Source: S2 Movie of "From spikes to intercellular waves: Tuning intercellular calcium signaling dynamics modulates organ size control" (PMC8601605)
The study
The authors combine live imaging of Drosophila larval wing imaginal discs with a computer model of calcium signalling between epithelial cells joined by gap junctions, and ask what sets the pattern of calcium activity across a growing organ.

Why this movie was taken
It is one of a set of example recordings of calcium activity in discs dissected from third-instar larvae and kept in culture (ex vivo). Genotype nub-Gal4>UAS-GCaMP6f, UAS-mcherry: nub-Gal4 drives expression in the wing disc pouch. GCaMP6f gets brighter when cytosolic calcium rises; mCherry is also expressed, but only one greyscale channel is shown, presumably GCaMP6f. The medium probably contained a low dose of fly extract (2.5%), though the caption does not say so. Single panel, 361 frames, spinning-disc confocal, 20x. The printed clock runs from 00:00 to 06:00 min, but the methods state 10 s intervals for one hour, which would fit 361 frames, so the true time scale is unsure. Scale bar 100 µm.

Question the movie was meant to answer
Where and when does calcium signal change in the pouch, how many cells take part, and how long does any change last?

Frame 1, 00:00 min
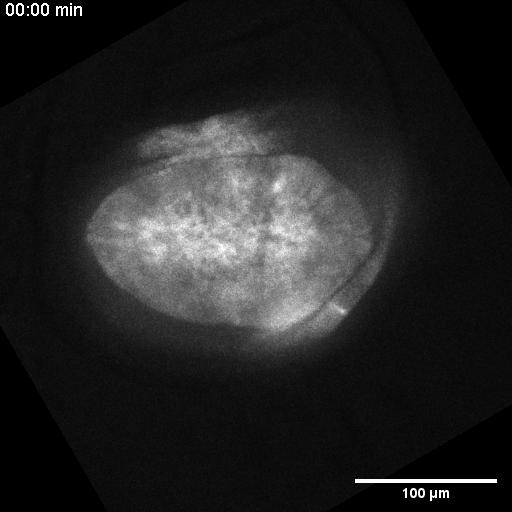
The wing pouch is the part of the larval disc that becomes the wing blade, a single sheet of tall, tightly packed epithelial cells bounded by folds. Here it is an oval about 200 µm long, and nub-Gal4 makes its cells produce GCaMP6f. From other work, these cells keep cytosolic calcium low by pumping it into the ER with SERCA. When a receptor activates phospholipase C, IP3 opens ER channels and calcium escapes, and released calcium promotes further opening until the channels inactivate and the pumps restore rest. Gap junctions of innexins let IP3 and calcium pass to neighbours, so one cell's release may stay private or recruit others. The recording asks which happens here.

At this moment the pouch shows no wavefront or organ-wide rise. Most cells share a moderate GCaMP6f signal, with a brighter, mottled band along the long axis, probably near the dorsal-ventral boundary, crossed by a dimmer stripe that may be the anterior-posterior boundary. One frame cannot separate higher resting calcium from more sensor or more tissue in focus. Two small spots stand out, one inside the pouch and one in the tissue beyond the bordering fold. Each is about the size of one or a few cells, so they are candidate local calcium spikes, and a broader patch at the pouch margin beside the fold may also be raised. Only later frames can show whether these fade or spread.

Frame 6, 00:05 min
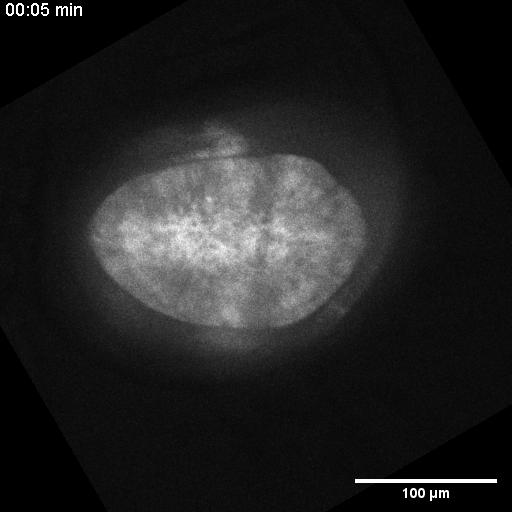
Both candidate spots behave as local calcium spikes: a few cells released calcium and returned to rest without recruiting the pouch. Inside the pouch, beside the dim stripe, the signal sharpened into a small arc, probably two or three neighbouring cells, narrowed to one intense spot a frame later, and was gone by 00:03. The cells beyond the fold brightened and widened slightly by 00:01, then decayed more slowly to a faint trace. Probably IP3-triggered ER release rose above threshold locally, while too little IP3 or calcium crossed gap junctions to fire quiescent neighbours; SERCA would then refill the stores. Shifting brightness within the arc could reflect passage between cells or separate firing.

The pouch spike lasts about three frames, so roughly 3 s by the clock or 30 s at 10 s intervals; the latter better fits epithelial spikes elsewhere. The broad marginal patch also faded, but a focus change is possible because nearby folds dimmed too. A faint new spot in the central band may be another spike starting.

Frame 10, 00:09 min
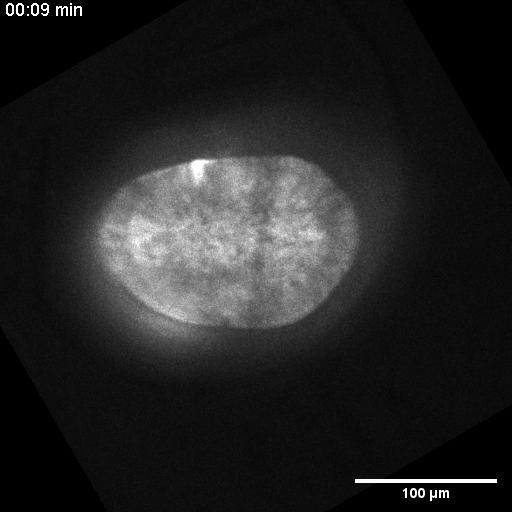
Single cells and small groups at new sites are now releasing calcium, while the pouch as a whole stays quiet. The faint spot noted before was a weak spike: it lies just off the central band, rounded up by 00:06 and was gone by 00:07. A second small spike then appeared at the pouch margin, was undetectable at 00:08, and at 00:09 an intense wedge about 12 by 16 µm lit up at nearly the same place.

The wedge probably includes several coupled cells, although cells tilting into the fold would be seen partly lengthwise, so fewer may be involved. IP3 remaining after the first release could have sensitised its neighbours, so the second release recruited more of them. Independent firing, or the same cells drifting out of focus at 00:08, is also possible.

The pouch outline shrinks slightly as the folds fade, so the focal plane probably shifted, and the dimmer central band need not mean lower resting calcium.

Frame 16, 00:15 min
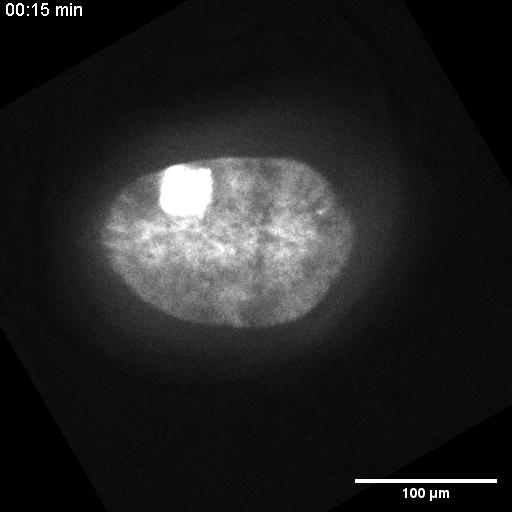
The pouch cells are now recruiting one another: calcium release has changed from isolated spikes to a spreading intercellular transient. The marginal wedge broke into two spots at 00:10, supporting several cells, and was gone by 00:11. After a quiet pause, a new group fired at 00:13 about 20 µm inward from it. This patch widened from about 20 to 30 to 37 µm, so perhaps a hundred or more of these narrow cells now take part.

Its front advances about 4 µm per frame, unevenly at first, with a projection toward the margin. Probably IP3 and calcium cross gap junctions and trigger ER release in the next cells. Regenerative release would explain the sharp edge better than passive diffusion, though GCaMP saturation hides internal gradients. The centre stays bright, so no recovery is visible yet.

The separate origin and pause argue against direct spread from the wedge, although invisible IP3 may have primed these cells. A small new spike also appears near the opposite end of the pouch.

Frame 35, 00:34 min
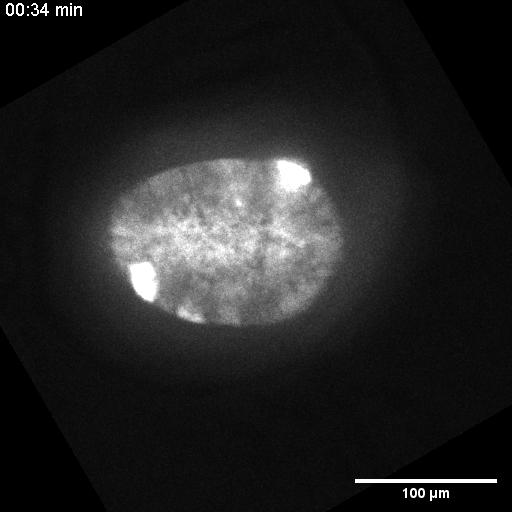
The large transient proved limited: it travelled a short way as a pulse and then ended without crossing the pouch. By 00:18 cells on its pointed-end side had recovered by roughly 15 µm, while others fired about 8 µm further toward the dim stripe, which lies nearer the blunt end, out to the margin and in a tail reaching the central band. Only a faint glow in that band and a small marginal spot remained at 00:21, and both were gone by 00:23. The event therefore lasted about ten frames, much longer than the single-cell spikes. Recovery behind a moving edge fits ER channel inactivation and SERCA refilling; spread probably stopped where too little IP3 reached neighbours to trigger release.

After a lull with a few small spikes, two groups, each 20-30 µm across, fired by 00:34 on opposite margins, with a weaker marginal group and a small interior spot that had both begun at 00:32. No wavefront links them, so they probably started independently, though a shared stimulus acting on sensitised marginal cells is possible.

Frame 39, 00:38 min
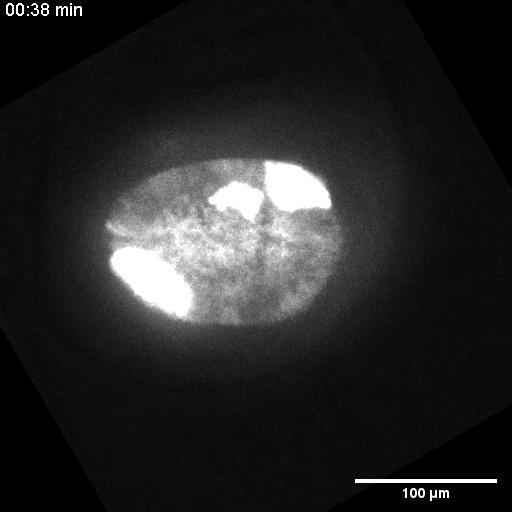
All three main sites have become spreading intercellular transients, so much of the pouch is now excitable, its interior as well as its margin. The interior spike grew from about 5 µm to 38 by 28 µm, mostly in the last two frames, as if a few firing cells had to supply enough IP3 and calcium before their neighbours could regenerate the signal. The larger marginal transient lengthened from about 30 to 70 µm, and the opposite one advanced roughly 4 µm per frame away from the dim stripe. Neither has recovered inside yet.

On its other side, that second front stopped beside the stripe after 00:35, leaving a straight edge, and the interior front now abuts the stripe from across it. Coupling or store release may be weaker there; older dye-injection work reported restricted coupling at compartment borders.

The weak marginal group was at rest by 00:36, yet cells at its site fire again now as the larger front reaches them, only about four frames after their first release, so that release left little lasting refractoriness.

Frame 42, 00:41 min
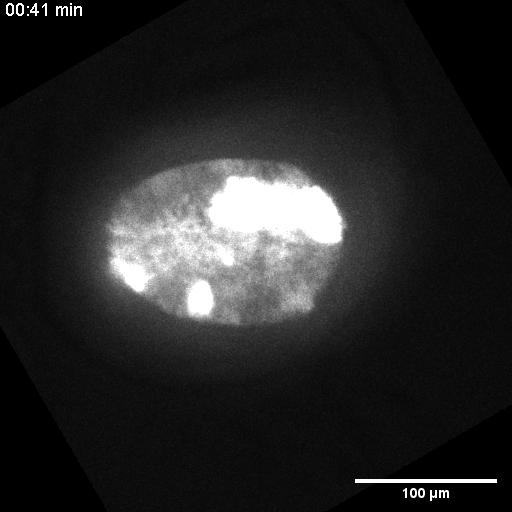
Two calcium transients have joined across the dim stripe into one active region about 95 µm long, so the border there slowed the spread but did not block it. The gap narrowed at 00:39 and closed at 00:40 where the two fronts faced each other. Nearer the margin, with no opposing front, only a speckled group in the stripe fired and soon faded. Probably IP3 and calcium arriving from both sides brought these cells to threshold, though weak coupling crossed after a delay would look similar.

The front also moved about 25 µm along the margin toward the blunt end of the pouch, while cells behind it returned to rest, as in a travelling pulse.

The opposite transient is ending unevenly. Its marginal cells recovered first, leaving an arch, then two remnants, one advancing along the margin toward the stripe. SERCA refilling with temporary IP3-receptor inactivation could explain this. A small spike also began in the central band at 00:40.

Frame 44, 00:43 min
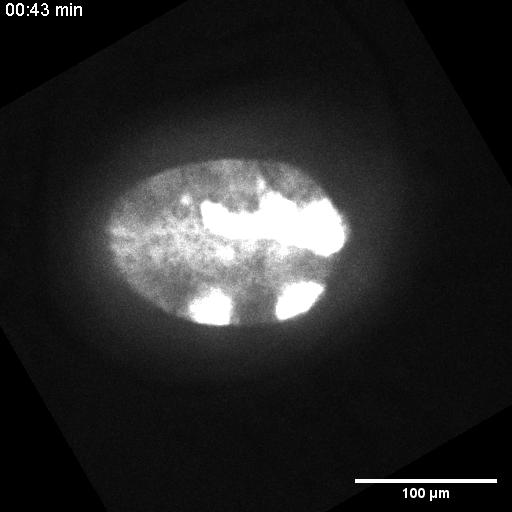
The main calcium transient is now a pulse sweeping toward the central band rather than a growing patch. By 00:43 its trailing cells, farthest from that band, had recovered across as much as 25 µm, first as a ragged edge of still-firing cells, while the opposite edge gained about 6-9 µm. Cells probably differ in when their IP3 receptors inactivate and SERCA refills their stores.

The remnant of the opposite transient keeps moving along the margin toward the dim stripe, about 7 µm per frame, as its inner cells recover; the other remnant had gone by 00:42. That path leads away from where this transient began and runs beside the site of the weak marginal group of 00:33. Cells there may be firing again, implying a short refractory period, though I cannot match individual cells.

Across the stripe, a new marginal group fired at 00:42 and widened from about 20 to 30 µm. Quiet cells separate it from both transients, so it probably started on its own, though subthreshold IP3 could have primed it.

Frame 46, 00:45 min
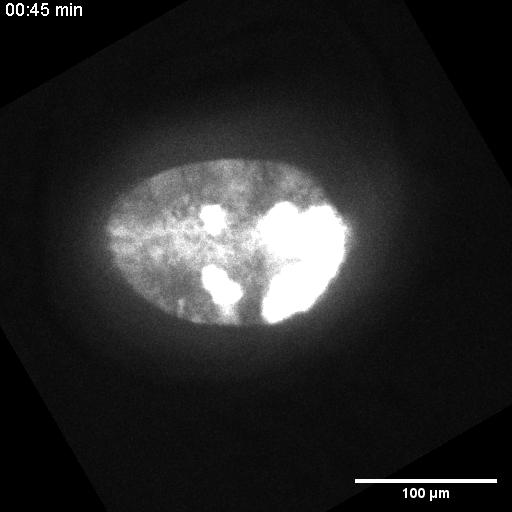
The two calcium pulses at the blunt end of the pouch have merged, so cells on both sides of the central band now fire together in a region about 85 by 60 µm. The gap of quiet cells along the margin shrank from about 18 to 11 µm at 00:44 and closed by 00:45, leaving a small notch of unrecruited cells inward. IP3 and calcium arriving from both fronts probably recruited them. If this band marks the dorsal-ventral boundary, it is no barrier here.

Only the blunt-end part of the main pulse crossed the band. Cells around its crossing of the dim stripe recovered, isolating a shrinking remnant about 20 µm across that stalled beside the band.

The opposite remnant turned inward, gaining about 16 µm alongside the stripe without crossing it, as marginal cells behind it recovered. A small spot fired ahead of it at 00:44 and was then absorbed, probably a more sensitive cell or two. At 00:44 it also spread briefly back along the margin, and cells at the weak group's site fired for a third time since 00:33. This repeat firing implies that stores and IP3 receptors can recover within several frames.

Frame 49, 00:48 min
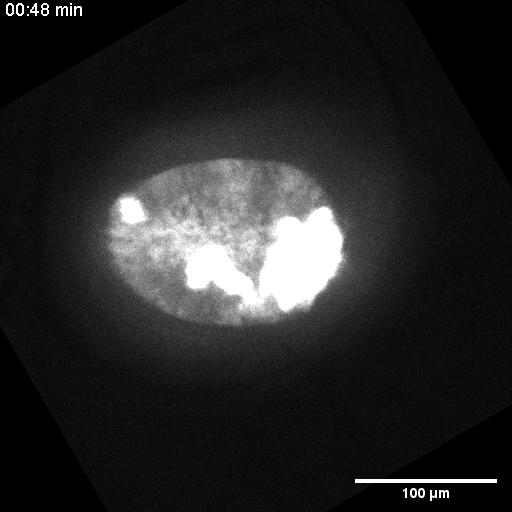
The pulse that had halted beside the dim stripe has joined the merged blunt-end pulse, the second time cells in this stripe have fired when fronts faced each other across it. The quiet gap narrowed from about 15 to 10 µm at 00:46 and closed by 00:47, except for cells right at the margin. This favours IP3 and calcium arriving from both sides as the trigger, although delayed passage from one side remains possible. By 00:48 the bridge is thinning and nearby marginal cells have largely recovered, while the pulse's inner front has gained 10-15 µm toward the central band and the pointed end.

In the merged region, the notch of quiet cells fired by 00:46, but recovery now cuts in from several edges, leaving a ragged outline as cells differ in when release stops. The isolated remnant beside the band was gone by 00:46. At 00:47 firing cells cover about 28% of the pouch.

A few separate cells fired at the pointed end at 00:46 and became a group about 20 µm across by 00:47. Quiet tissue surrounds it, so it probably arose independently.

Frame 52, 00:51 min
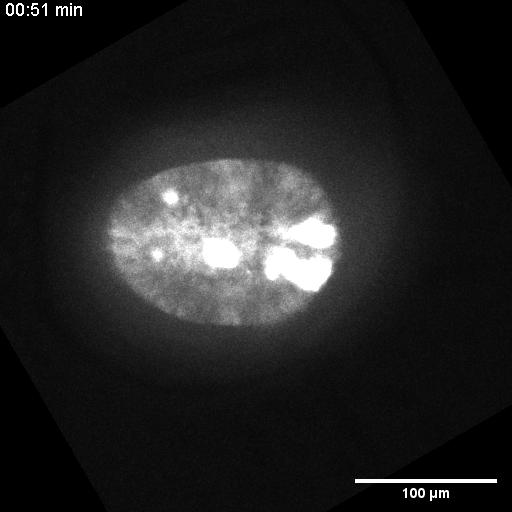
The blunt-end calcium pulse is now ending faster than it recruits cells, with recovery opening inside it as well as at its edges. Holes at 00:50 joined by 00:51 into a thin line of resting cells running along or beside the central band to the margin, splitting it into patches about 32 and 46 µm long. This line lies near where the two pulses met, so its cells may simply share a firing time; faster SERCA uptake or earlier IP3-receptor inactivation there is also possible.

The bridge across the dim stripe had broken by 00:49, after only two or three frames, consistent with weaker or briefer release there. The interior pulse it left gained about 6 µm into the band, mostly by 00:49, then shrank to about 27 by 21 µm as cells on its pointed-end side recovered.

The pointed-end group was gone by 00:50, having failed to recruit the pouch. At 00:51 two isolated spikes appeared in resting tissue, so initiation continues.

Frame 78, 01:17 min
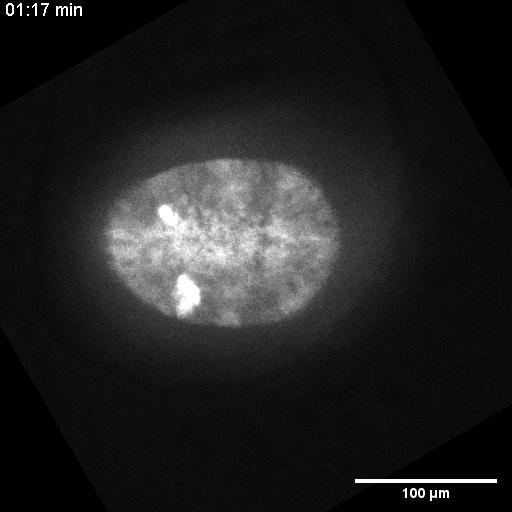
The pouch returned to rest after its burst of coupled calcium release, then began firing again at separate sites. The interior pulse did not simply fade: from 00:51 its firing zone shifted about 30 µm toward the dim stripe, 4-5 µm per frame, as cells behind it recovered. It absorbed a small group beside the stripe, reached the stripe at 00:56 and ended there by 00:58, again without crossing. The blunt-end patches had recovered by 00:55.

The pouch was then almost silent until 01:13, with one tiny spike at 01:05. The pause may reflect store refilling and IP3-receptor recovery, low IP3, or simply rare initiation. The mottled band persists, so it does not depend on these transients.

At 01:13 a spike of a few cells at the edge of the former blunt-end patch shows that excitability had returned there; it was gone by 01:15. Two pointed-end groups then grew from faint spots within two or three frames: one beside the central band from 01:14, and one near the margin from 01:15 that reached about 20 by 30 µm. Quiet cells separate them, so they probably started independently.

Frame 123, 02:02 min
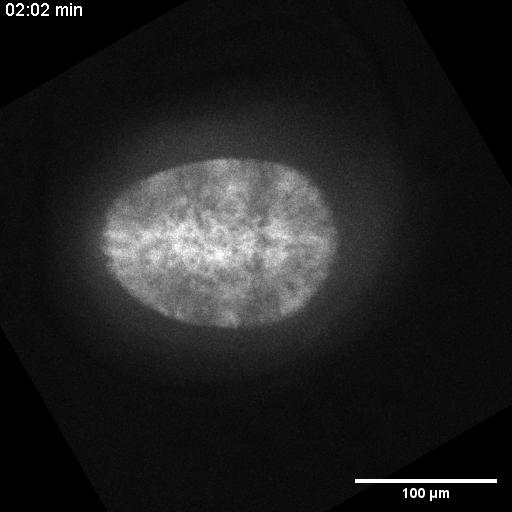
The pouch cells kept releasing calcium in local groups that recruited a few neighbours and then fell quiet, none approaching the earlier joined pulses. Both pointed-end groups ended at 01:18, and the tissue rested until 01:22. A marginal group, an interior group and one nearer the pointed tip then fired separately. Since four quiet frames separate them from the earlier groups, they are new starts rather than remnants of one pulse. The tip group spread to about 44 by 23 µm by 01:27, and all had recovered by 01:29.

From 01:37 an interior group of speckles grew into a transient about 33 by 20 µm at 01:41, while a second group beside the dim stripe flashed for three frames without joining it. A marginal group across the stripe reached about 29 by 22 µm and faded by 01:45. Thereafter only spikes of one to several cells appeared, one lasting from 01:49 to 01:53, and none is active at 02:02.

Recruitment probably stops where too little IP3 reaches neighbours; depleted stores or chance could also explain the lull.

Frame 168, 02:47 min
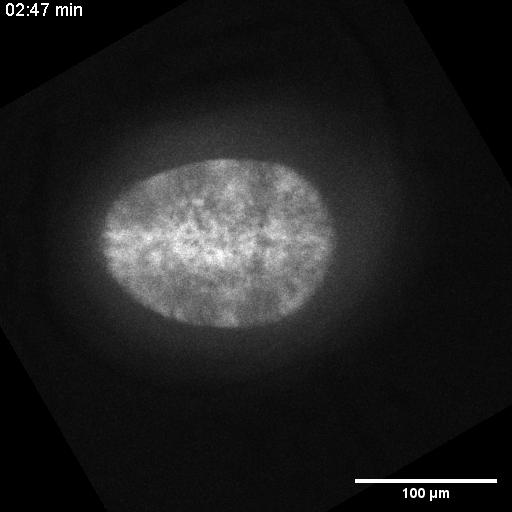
The pouch cells left their lull and again recruited one another, so excitability had not run down. A transient near the margin on the pointed-end side grew from a few cells at 02:05 to about 37 by 30 µm at 02:08, then broke into specks as it recovered by 02:12. By 02:17 groups about 20 µm across fired on either side of the dim stripe, with about 10 µm of mostly quiet cells between them. The one on the blunt-end side stopped at 02:18; its partner lasted to 02:21.

A new site then fired at the blunt-end margin at 02:21, about 27 µm from the group that had stopped three frames earlier, so it was probably a separate start, though that group may have primed it. Its cells recruited neighbours steadily, 27 by 45 µm by 02:24 and about 40 by 73 µm by 02:32, crossing the central band to the opposite margin as outer cells recovered. By 02:34 it was about 90 µm long, with a straight edge along the dim stripe.

It also reoccupied the site of the group that had stopped at 02:18, so stores and IP3 receptors had recovered there within about ten frames. It had gone by 02:40, when a distant marginal group fired, probably independently; by 02:47 the pouch was nearly quiet.

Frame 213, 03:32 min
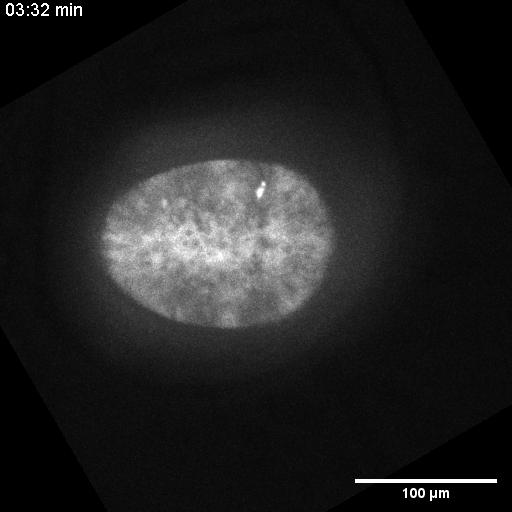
The pouch cells went from near quiet to another limited intercellular transient and back to isolated spikes, so rest and recruitment keep alternating. A few small spikes came first, including one at the blunt-end margin at 03:02 and a group about 20 by 11 µm in the central band beside the dim stripe at 03:04-03:07. After four or five quiet frames, a spot fired at 03:12 on the pointed-end side and recruited neighbours over about 40 µm by 03:15. By 03:17 an arch about 50 µm across joined the margin to the central band.

Resting cells in the hollow of the arch are those that fired first, so this is a pulse moving outward from its origin while cells behind it recover. Its front kept near 4-6 µm per frame. The band side ended by 03:19, while marginal cells went on firing, dimmed, and flared once more further toward the pointed tip before stopping at 03:24. A separate spike about 6 µm wide fired then across the stripe.

At 03:32 a few cells apparently in the stripe itself fired, in a cluster about 7 by 13 µm. No active front is visible nearby, so stripe cells can also fire without IP3 and calcium arriving from both sides.

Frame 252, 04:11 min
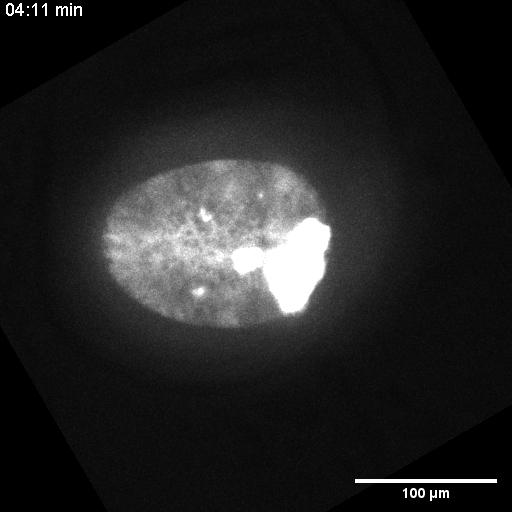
The pouch cells went from local firing to one of the largest joined transients since the early burst, built from several separate starts. Small groups continued until 03:49, including one in the central band lasting from 03:37 to about 03:43, and the tissue then rested for several frames. At 03:56 marginal cells at the blunt end fired and the margin there was dented at 03:58. At 04:01 others fired nearer the tip, and the margin bulged and was drawn into a point by 04:04. Calcium rose before or with each shape change, so release may have driven local contraction; an outside pull or another cause of both remains possible. In other work on wing discs, raised calcium after SERCA loss accompanies myosin activation (PMC5317010), and mechanical stress can itself evoke calcium waves (PMC4980486).

Cells beside the tip fired again at 04:05 and recruited neighbours at about 4-5 µm per frame. A small group beside the stripe started at 04:08 and another at the margin across the central band at 04:09, and by 04:11 all three had joined. The joined edge mostly follows the dim stripe.

Meanwhile a pointed-end group shifted about 25 µm to the margin by 04:04, then recovered. The stripe cells of 03:32 fired again at 03:41 and 04:09, a clear case of repeat firing.

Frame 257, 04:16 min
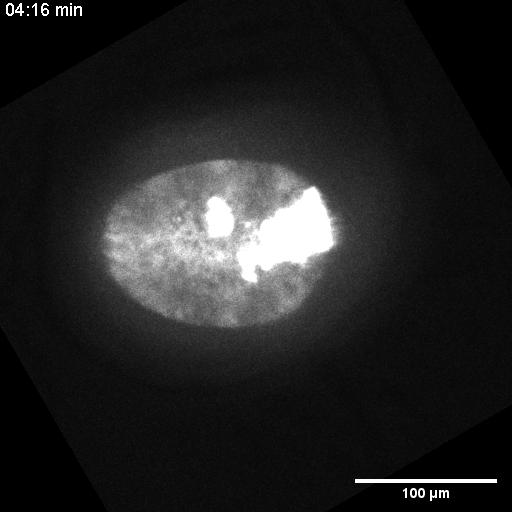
The calcium transient at the blunt end has become a pulse crossing the central band. Cells at its leading edge fired about 22 µm further along the margin in five frames, again roughly 4 µm per frame, while cells on the opposite side recovered across about 30 µm by 04:15. That recovery began as a ragged fissure at 04:13 and left a marginal remnant that was gone by 04:16. These cells had fired one after another over about seven frames yet recovered within about three, so recovery does not simply replay the order of firing. Cells reached late may have stopped sooner, or SERCA uptake and IP3-receptor inactivation may differ between them.

The central-band group fused with the pulse by 04:13. Across the dim stripe, the interior spike recruited neighbours to about 19 by 28 µm, advancing toward the stripe as its trailing cells recovered. A small arm of cells in or beside the stripe fired between the two fronts but had mostly faded by 04:16 without joining them, so facing fronts do not guarantee a bridge.

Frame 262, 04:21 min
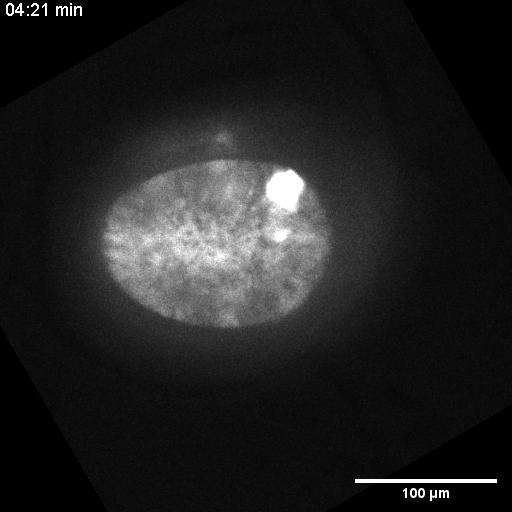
The blunt-end pulse is ending across most of its area, but one part still recruits cells toward the margin. Cells along the outer margin recovered first, from 04:17, and a notch of resting cells then cut inward, leaving two lobes at 04:20. The central-band lobe shut off almost together, with only a weak spot about 10 µm across left at 04:21. The other lobe's front gained about 14 µm between 04:18 and 04:21, near the usual 4 µm per frame, and is now a compact marginal group about 26 by 29 µm. Its edge facing the dim stripe hardly moved, so recruitment ran alongside the stripe, as if coupling or release were weaker there. ER channel inactivation and SERCA uptake probably explain the recovery behind it.

The tail beside the stripe and the interior group across it broke into specks at 04:17, so both failed without bridging. Beyond the fold, a faint spot at 04:21 may be a separate spike.

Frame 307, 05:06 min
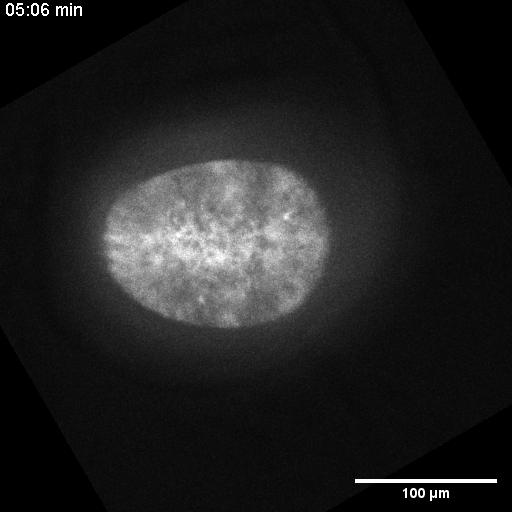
The pouch cells have gone from coupled transients back to isolated spikes. The blunt-end marginal group faded over 04:23-04:26, while two specks at 04:26 on the pointed-end side grew into a group about 34 µm across by 04:28. It began far from any active cell, so it started independently. A smaller group, about 17 by 11 µm, fired in the central band from 04:26; the weak spot there at 04:22 had gone three frames before, about 30 µm away across the dim stripe, so it too was probably a separate start.

The larger group split at 04:30; one lobe ended, while the other travelled as a shrinking pulse to the margin by 04:34. At 04:32-04:35 an interior group about 20 µm across fired without joining it. On the opposite margin a group that began at 04:33 was a lens about 37 µm long by 04:36; it then moved inward and toward the stripe as marginal cells recovered, and ended by 04:44.

Afterwards only spikes and one group about 15 µm across at 05:04 fired. At 04:51 the earlier stripe cluster fired again. Initiation continues with little recruitment, probably because too little IP3 reaches neighbours or their receptors remain refractory. Repeated recoveries argue against lasting run-down.

